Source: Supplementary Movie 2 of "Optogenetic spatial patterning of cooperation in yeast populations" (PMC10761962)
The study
The authors put the yeast invertase gene SUC2 under a blue-light-inducible promoter (EL222/pC120; strain yPH_536, "OptoSuc2"). Invertase splits sucrose outside the cell into glucose and fructose, which can diffuse to neighbours. They use patterned light to set which cells make invertase, and study growth across the population.

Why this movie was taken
It is a first demonstration of the OptoCube, an incubator with a projector above and a flatbed scanner below Petri dishes. OptoSuc2 cells are embedded in a thin agarose layer over gel containing 1% sucrose. A portrait of Maud Menten is projected in blue light (460 nm) onto the dish for 45 h; the projected pattern itself is not shown. No fluorescence: these are scans of one whole dish. Left, scan with the first image subtracted as background (brighter means more cells); right, the same scan inverted. The bright (left) or dark (right) ring is the dish edge. Printed clock (h:min) runs from 00:30 to 45:00, about 30 min per frame. Scale bar 1 cm.

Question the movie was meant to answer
Where on the dish, and when, do the yeast grow under the projected light pattern?

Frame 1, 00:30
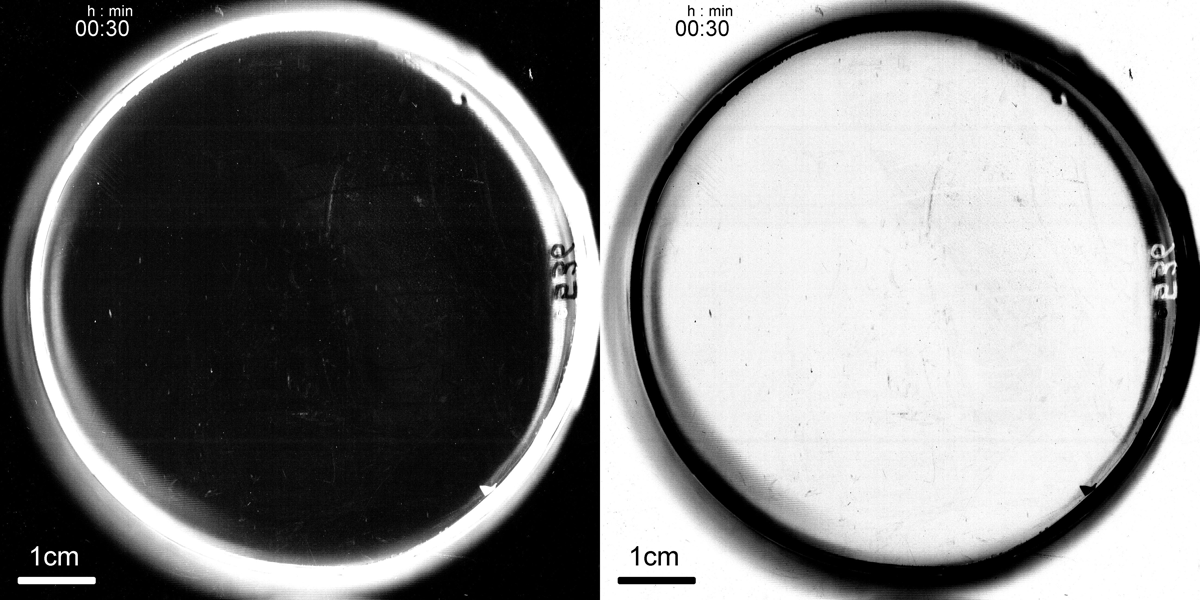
The yeast in this dish are a sparse population fixed in place in agarose, so each cell's daughters stay beside it and any pattern must come from local growth rather than movement. Their main carbon source, sucrose, has to be split outside the cell before it can feed them well. In OptoSuc2 that step depends on light: blue light makes EL222 dimerise and bind pC120, SUC2 is transcribed, and invertase is secreted, in yeast mostly into the periplasm and cell wall. The cells import glucose and fructose through hexose transporters, but in well-mixed cultures most of the hexose escapes the producer, making invertase a shared good. The projected portrait therefore sets who produces, while sugar diffusion, over millimetres within hours, helps set who benefits. The experiment tests whether growth follows the light or blurs beyond it.

At 00:30 the population has not measurably grown: the gel is uniformly dark inside the dish edge, with no trace of a face. Because the first scan is subtracted, this means no added biomass, not an absence of cells. Half an hour is less than one typical yeast division. EL222 has probably already switched on in lit cells, but scattering cannot report transcription or invertase.

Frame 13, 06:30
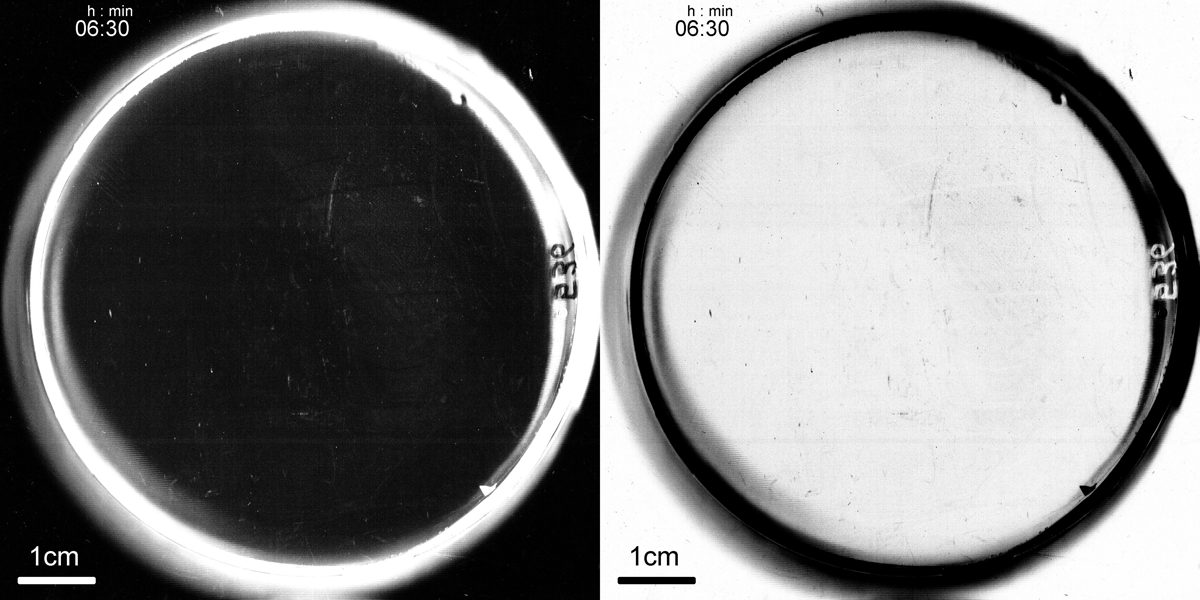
The yeast are still in a hidden phase: six hours of light have produced no biomass the scanner can detect, and no part of the portrait has appeared. The gel becomes very slightly hazier by 01:30 and then creeps up a little more, by the same small amount across the dish. Dividing cells would compound and would differ from place to place, so this is more likely gel or scanner drift than growth.

Two explanations fit. Transcribing SUC2, secreting invertase and loading the cell wall probably takes an hour or two. Sparse producers then feed hexose into a large volume of gel, where it diffuses away and stays dilute, so early division may be slow. Alternatively, lit cells may already be dividing: at roughly 2 h per doubling, three rounds give only eightfold more cells, which could still scatter too little light. The scans cannot separate these, and the blank unlit areas do not yet show that growth depends on light.

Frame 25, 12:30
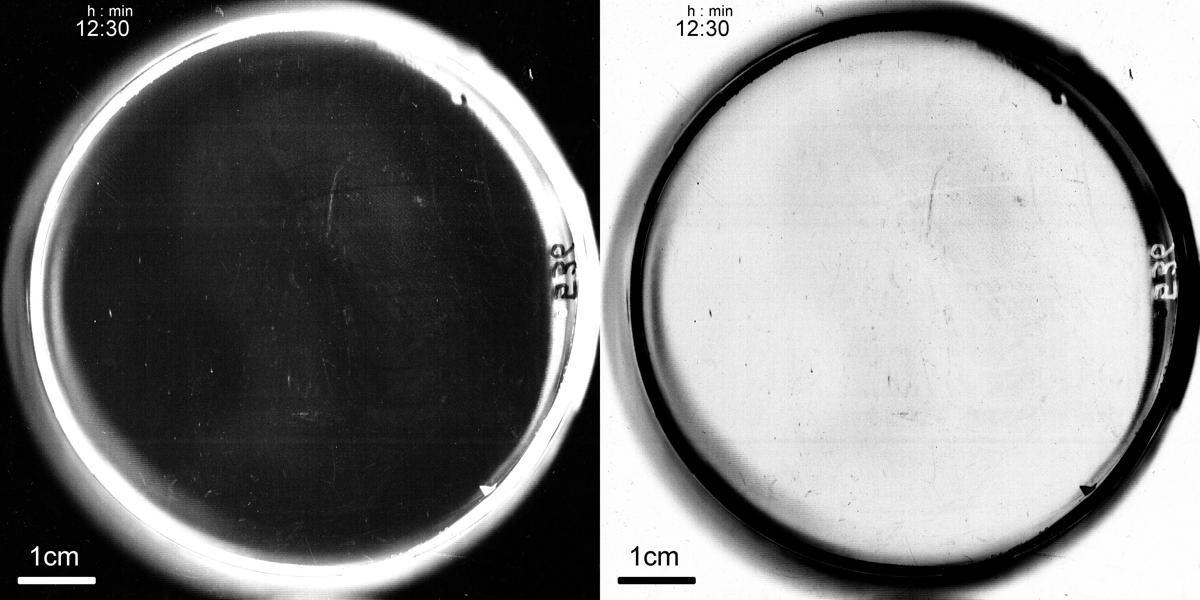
Some yeast have now made enough daughters for the scanner to detect, and growth is patterned. Averaged over areas of several square millimetres, the first excess over the still-empty margin appears at about 07:30 to 08:00. It doubles roughly every hour and a half, and becomes a faint haze to the eye around 10:30 to 11:30. By 12:30 it forms a broad arch across the upper dish and a patch below the centre, joined by fainter growth, so the outline of hair and neck is already continuous. A weak separate spot lies under the arch, probably an eye. Because the cells are fixed in place, this pattern marks local division, probably where light has switched on SUC2; without the projected image, that match is inferred. Steady compounding fits cells that had been dividing below the detection limit, although slow hexose build-up before 07:30 remains possible.

The growth fades out over about 2 mm at its border. Glucose and fructose can diffuse roughly a centimetre in 12 h, so neighbours outside the light may already be feeding on them. However, scattered light could also soften so faint an edge. The darker gel outside may hold cells dividing more slowly, below detection, rather than none at all.

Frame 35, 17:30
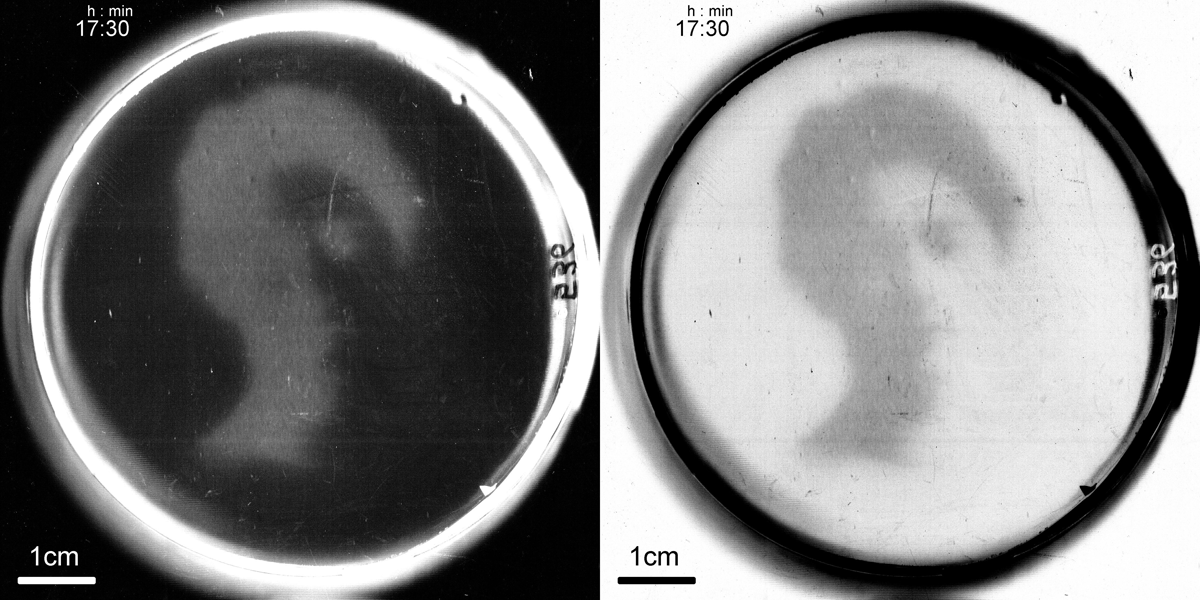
The yeast have moved into fast, local growth, and the portrait now emerges as biomass. The arch and lower patch seen at 12:30 thicken steadily, the fainter growth that links them becomes plain by about 14:00, and the eye spot is clear by about 15:00. Doubling slows after 14:00, and the hair and neck then add a nearly constant amount of biomass each hour, which suggests that something other than cell number, probably sugar supply, has begun to limit them, although dense cells may also scatter less than in proportion. The outer contour stays in place, and its fall-off remains about 2 mm wide while contrast rises more than sixfold.

This is striking because hexose could have diffused much farther. Probably the dense lit cells, with invertase in their own walls, take up much of the sugar before it escapes, while distant cells receive too little to grow visibly. Exponential growth would amplify that difference. The eye stays fainter than the large arch and doubles a little more slowly at first, perhaps because a small producer group loses more sugar to its surroundings, though dimmer light there would look the same. The slight haze within a few millimetres of the contour, including the nape and the face side, could be growth on leaked hexose, weak induction or light scattered by the portrait.

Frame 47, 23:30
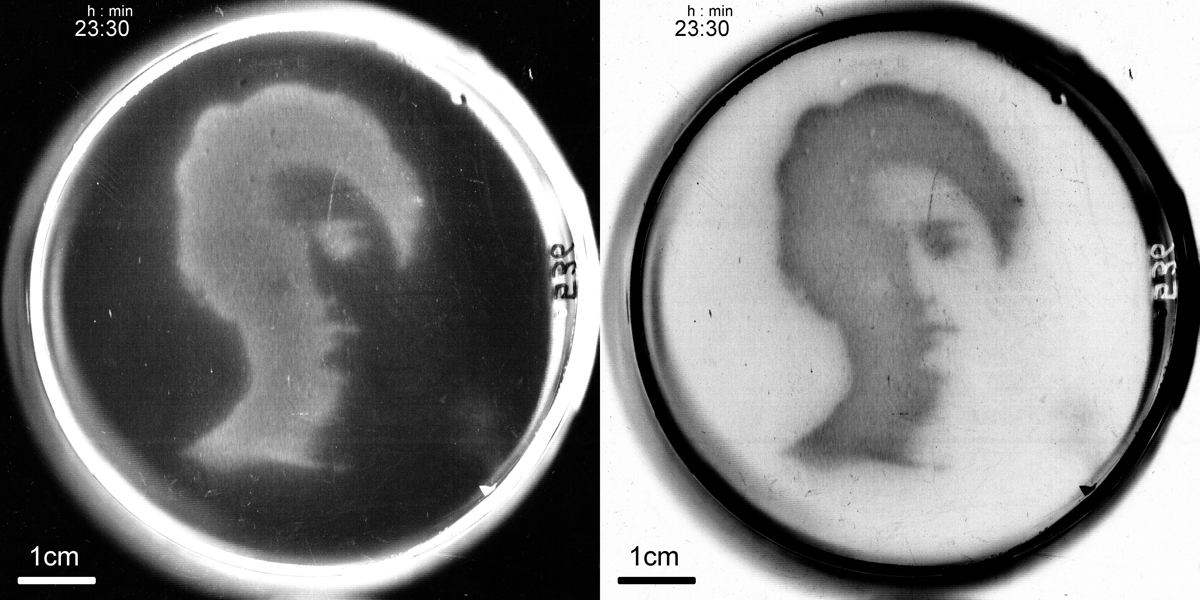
The yeast deep inside the portrait come to an abrupt halt while those at its border go on growing. Hair and neck interiors thicken at full speed until about 19:00, then drop below a tenth to a third of that rate by 20:00 to 21:00 and almost stop by 22:00. Border cells carry on, so a dense rim stands out along the hair from about 19:30 and along the neckline after 21:30, and nose, lips and chin sharpen. Probably the crowded interior has run out of sucrose or another shared nutrient, whereas edge cells still draw on little-used gel. A brighter outline in the projection could also make a rim, but the paper's line-pattern movie (Supplementary Movie 3) favours depletion: wide lit lines are flat at 17:30 and gain dense edges by 25 h.

The eye, slower at first, now exceeds the nearby interior. A small group may lose more sugar early yet starve later; in that same movie the narrowest line appears last and ends densest.

The gel outside begins to thicken too, first within about 2 mm of the contour and at the nape, then farther behind the head. It keeps rising after the interior stops, so it is not only light scattered by the portrait; leaked hexose, stray light or basal SUC2 expression could feed it. A faint separate patch beyond the chin, visible from about 20:30, is cut off from the main growth by darker gel, so weak local induction explains it better than leaked sugar.

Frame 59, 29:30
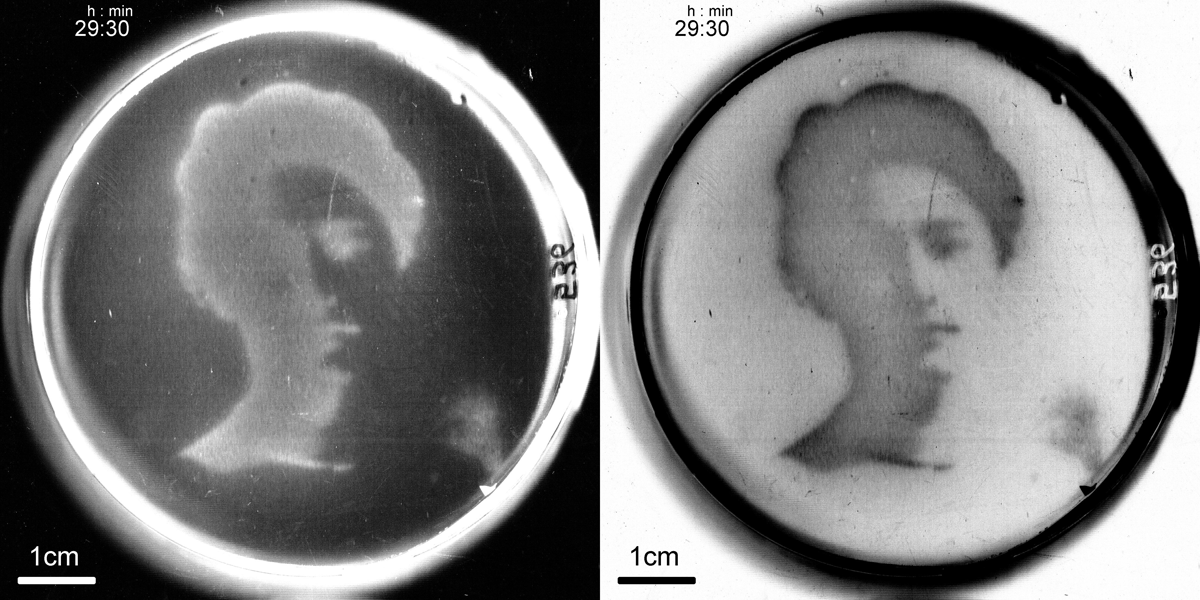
The interior producers stay arrested, while cells at the border and in the surrounding gel keep growing. Over these six hours the crown and neckline thicken by about a fifth while the interior changes by about 2%, which strengthens the depletion idea. The hair edge at the back and the eye slow down from about 25:00, so exhaustion is spreading from the interior into the border and small features.

The main growth is now outside the portrait, and it is ordered by distance from the producers. Behind the head, yeast within 2 mm thickened first and those about a centimetre away followed some six hours later; the nape pocket rose early and is already levelling off. The contour moves by only about half a millimetre. This order fits hexose leaking outward to yeast that make little invertase. Stray light or basal SUC2 expression could add to it, but neither alone predicts such a sequence unless the light itself fades with distance. The haze is weaker and later on the face side, where the producers form only thin strips such as the forelock and lips, so there may be less sugar to leak.

The isolated patch beyond the chin grows fastest of all, becoming mottled by 28:30. It stays separated by darker gel, consistent with weakly induced cells that started late and still have fresh medium.

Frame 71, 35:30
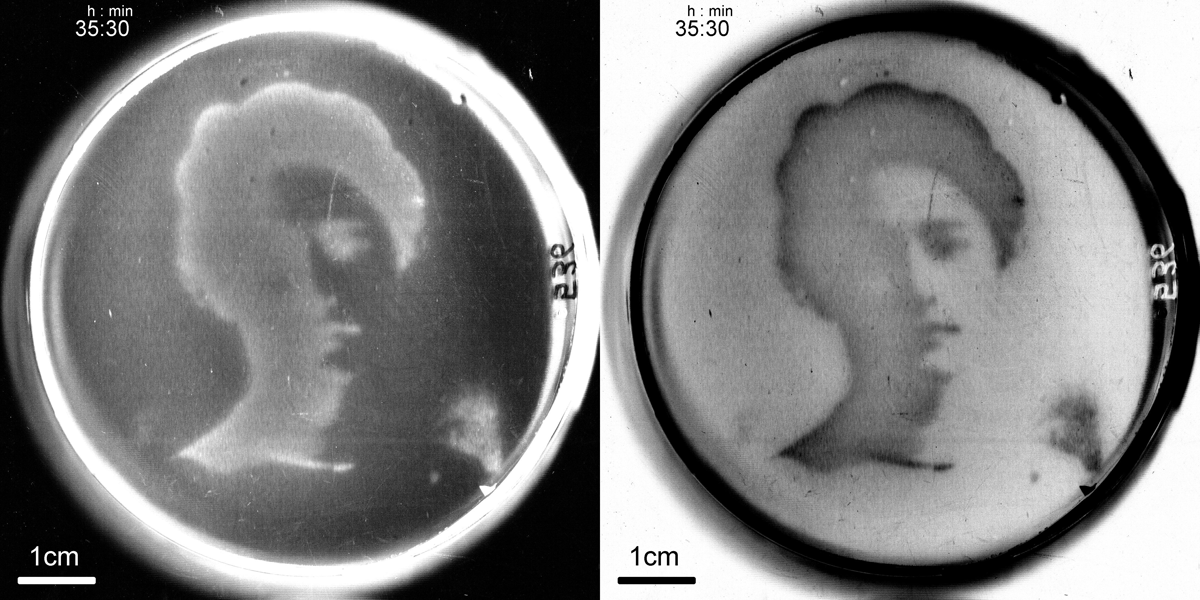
Growth outside the portrait is moving away from it. Behind the head the haze thickens most several millimetres to a centimetre from the hair, while the nape pocket has stopped and yeast next to the hair are slowing. The interior producers do not change. By 35:30 the gel nearest the back of the hair has become about as dense as the portrait's interior, so contrast is lost because the surroundings catch up, not because portrait cells disappear.

Leaked hexose is the likeliest feed. Over about 30 h, sugar can diffuse some 1.5 cm, roughly the distance from hair to dish wall, and haze now also creeps into gel near the face while the far face-side margin stays darkest. The gel beyond the forelock is closer to producers than much of the hazier gel behind the head, but the forelock is thin, and a thin band should release less sugar. In the paper's line-pattern movie (Supplementary Movie 3), unlit gel beside a wide lit line is about three times as dense at 35 h as beside the narrowest one, so basal expression alone is a poor explanation. Stray light would also scale with the lit area.

The patch beyond the chin grows denser and more mottled. A small round spot near it and a faint patch behind the neck also become clearer. My preference for weak induction there now looks less secure; locally dense seeding, sugar-independent variants or contaminants could also make such clumps.

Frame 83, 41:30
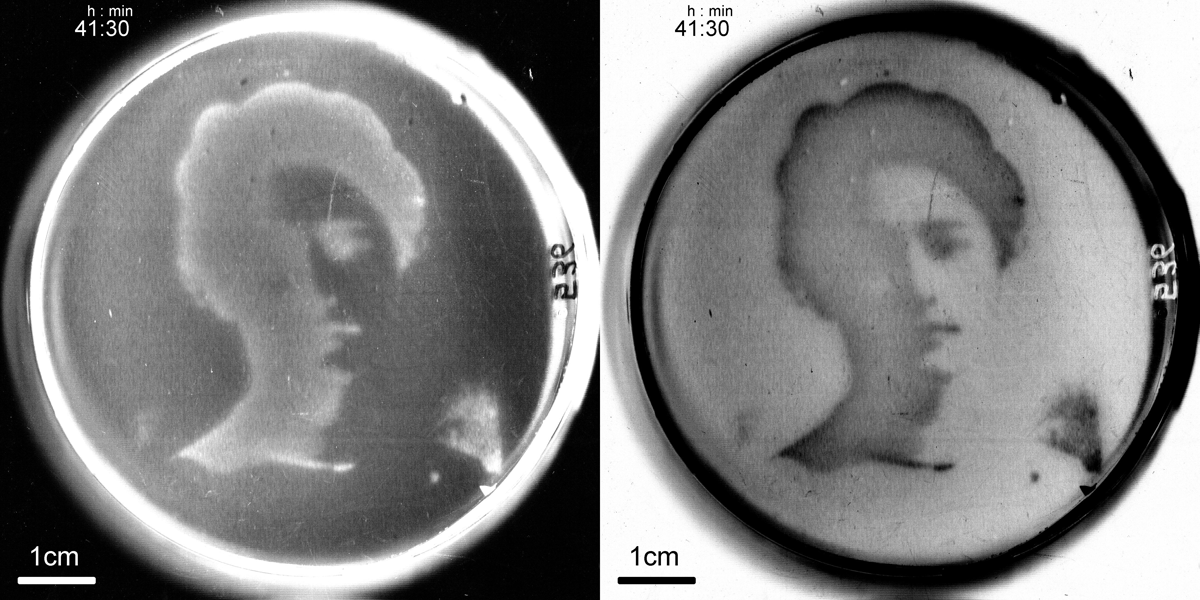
The portrait's producers remain at a standstill, while the yeast still growing are those farthest from them. Over these six hours the interior, rim and facial features barely change, and so do the nape and the gel within about 5 mm of the back of the hair. Haze goes on thickening toward the dish wall behind the head and below the neck, and more slowly along the far face-side margin. The gel behind the head is now slightly denser than the portrait's interior, so only the rim and features still stand out on that side. The lit cells have probably entered a stationary-like state, limited by sucrose or another shared nutrient, since continued light does not restart them.

The pocket at the nape, partly enclosed by producers, is clearer than gel farther behind the head, although its yeast grew earlier. Leaked hexose can explain both: nearby producers probably fed these cells first and then drained the nutrients they needed, while cells farther away started later with more left to use. Basal SUC2 expression or stray light could help sustain the farther cells; ethanol from fermenting producers is another possible, unmeasured food.

The patch beyond the chin gains little and does not spread, so it may be nearing its local limit, but the small round spot near it keeps thickening steadily.

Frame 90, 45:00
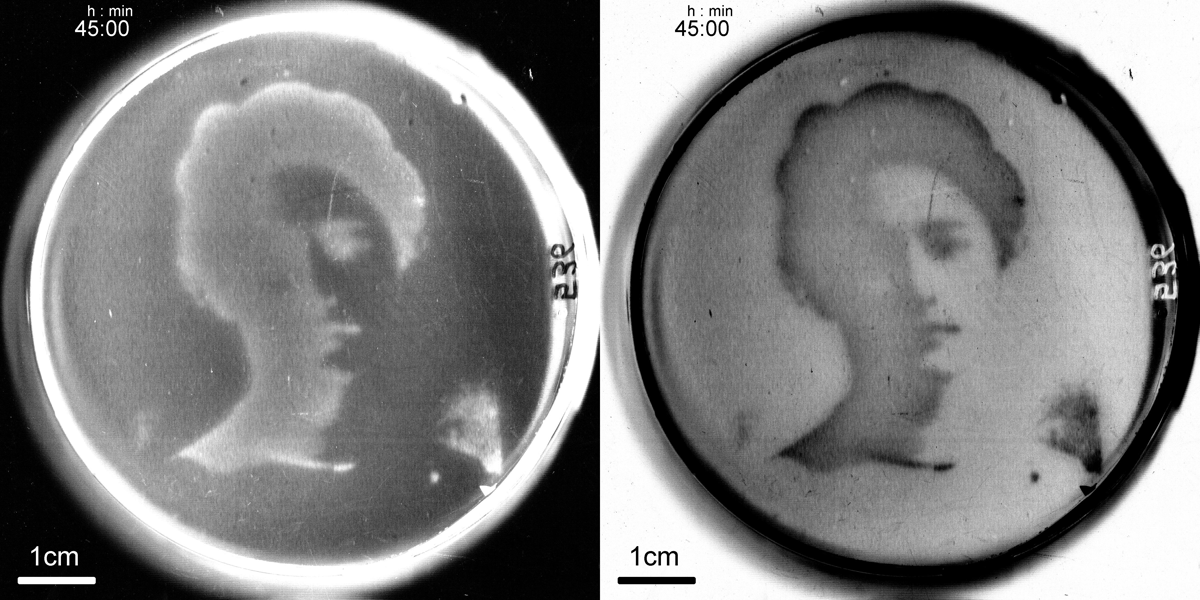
The portrait yeast are at a standstill, but the population as a whole is not. Over these last 3.5 h the hair, rim, facial features and nape hold their density. The outlying gel below the neck, near the wall behind the head and along the face-side margin still thickens slowly, by roughly 1 to 4% per hour, and the small round spot near the chin patch grows faster. What remains of growth is therefore at the places the portrait reached last. The interior plateau is probably real rather than a scanner ceiling, because the rim still scatters more than the interior does. Depletion of sucrose or another shared nutrient remains the likeliest cause, but scattering shows accumulated biomass, not whether cells are still metabolising or secreting invertase.

The portrait lasts because embedded cells stay where they divided. Growth became measurable at about 08:00 and visible at 10:30 to 12:30, stopped in the interior at about 20:00, continued at the rim until about 30:00 and then moved outward through the surrounding gel. Light-driven SUC2 probably gave lit cells this lead, with outside growth later eroding contrast until the gel behind the head matched the interior. Separating leaked hexose from basal expression or stray light would need an unlit dish and a SUC2-less strain beside producers.

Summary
Each embedded yeast cell stays where it is, so its daughters record local growth. In OptoSuc2, blue light activates EL222, which switches on SUC2. Secreted invertase splits sucrose, and cells import the glucose and fructose that do not diffuse away. Scattering reports only the accumulated biomass.

For about 7.5 h no growth was detectable, probably because early divisions and dilute hexose left too few cells to scatter measurably. Growth then compounded with a doubling of about 1.5 h, became visible at 10:30 to 12:30 as an already continuous hair and neck, and resolved into eye, nose, lips and chin by 23:30. Interior cells stopped almost abruptly at about 20:00, probably through depletion of sucrose or another shared nutrient, while border cells continued until about 30:00 and formed a dense rim. Yeast outside the portrait thickened next, those nearest the producers first and those a centimetre away hours later. By 41:30 the gel behind the head was slightly denser than the portrait's interior. At 45:00 the portrait and nape were at a standstill, but the outlying gel was still growing slowly. The contour hardly moved.

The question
Partly answered. The yeast grow first in a recognisable portrait, measurable from about 08:00, visible from 10:30 to 12:30 and clear by 23:30, with borders and features resolved to a millimetre or two. A face could hardly arise without the projection, so light clearly patterns growth. Growth is not confined to it: outside yeast thicken from about 20:00, and an isolated patch grows beyond the chin. At 45:00 the portrait stays legible mainly through its rim and features. Because the projected image is not shown, the exact match of growth to light cannot be checked. The distance-ordered spread fits leaked hexose, and in the paper's Supplementary Movie 3 unlit gel grows far more beside wide lit lines than beside the narrowest one, so basal expression alone is unlikely. A different light-controlled SUC2 strain made no discernible lawn on sucrose in the dark (PMC8386412). Stray light is not excluded without a SUC2-less strain.

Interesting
First, border cells out-yield interior producers (from 19:30). Dense producers may exhaust shared nutrients while border cells draw on fresh gel. I am confident of the rim and fairly confident of the cause: in Supplementary Movie 3, wide lit lines are flat at first and later gain dense edges, and the narrowest line starts last but ends densest. Measure sugars across such lines, and vary sucrose and nitrogen to find what runs out.

Second, the nape pocket, partly enclosed by producers, grows early, stops by about 30:00 and ends clearer than gel farther behind the head, which starts later. Producers may first feed and then starve their near neighbours. Confidence is moderate, because stray light or uneven gel could contribute. Map the light, and place labelled SUC2-less cells at set distances from producers.

Third, the mottled patch beyond the chin, faint from 20:30, grows dense without spreading, and a round spot near it is still thickening steadily at 45:00. They could be dense seeding, light-independent variants, contamination or stray induction; I cannot choose. Pick cells, identify them, sequence the SUC2 locus and regrow them in darkness.

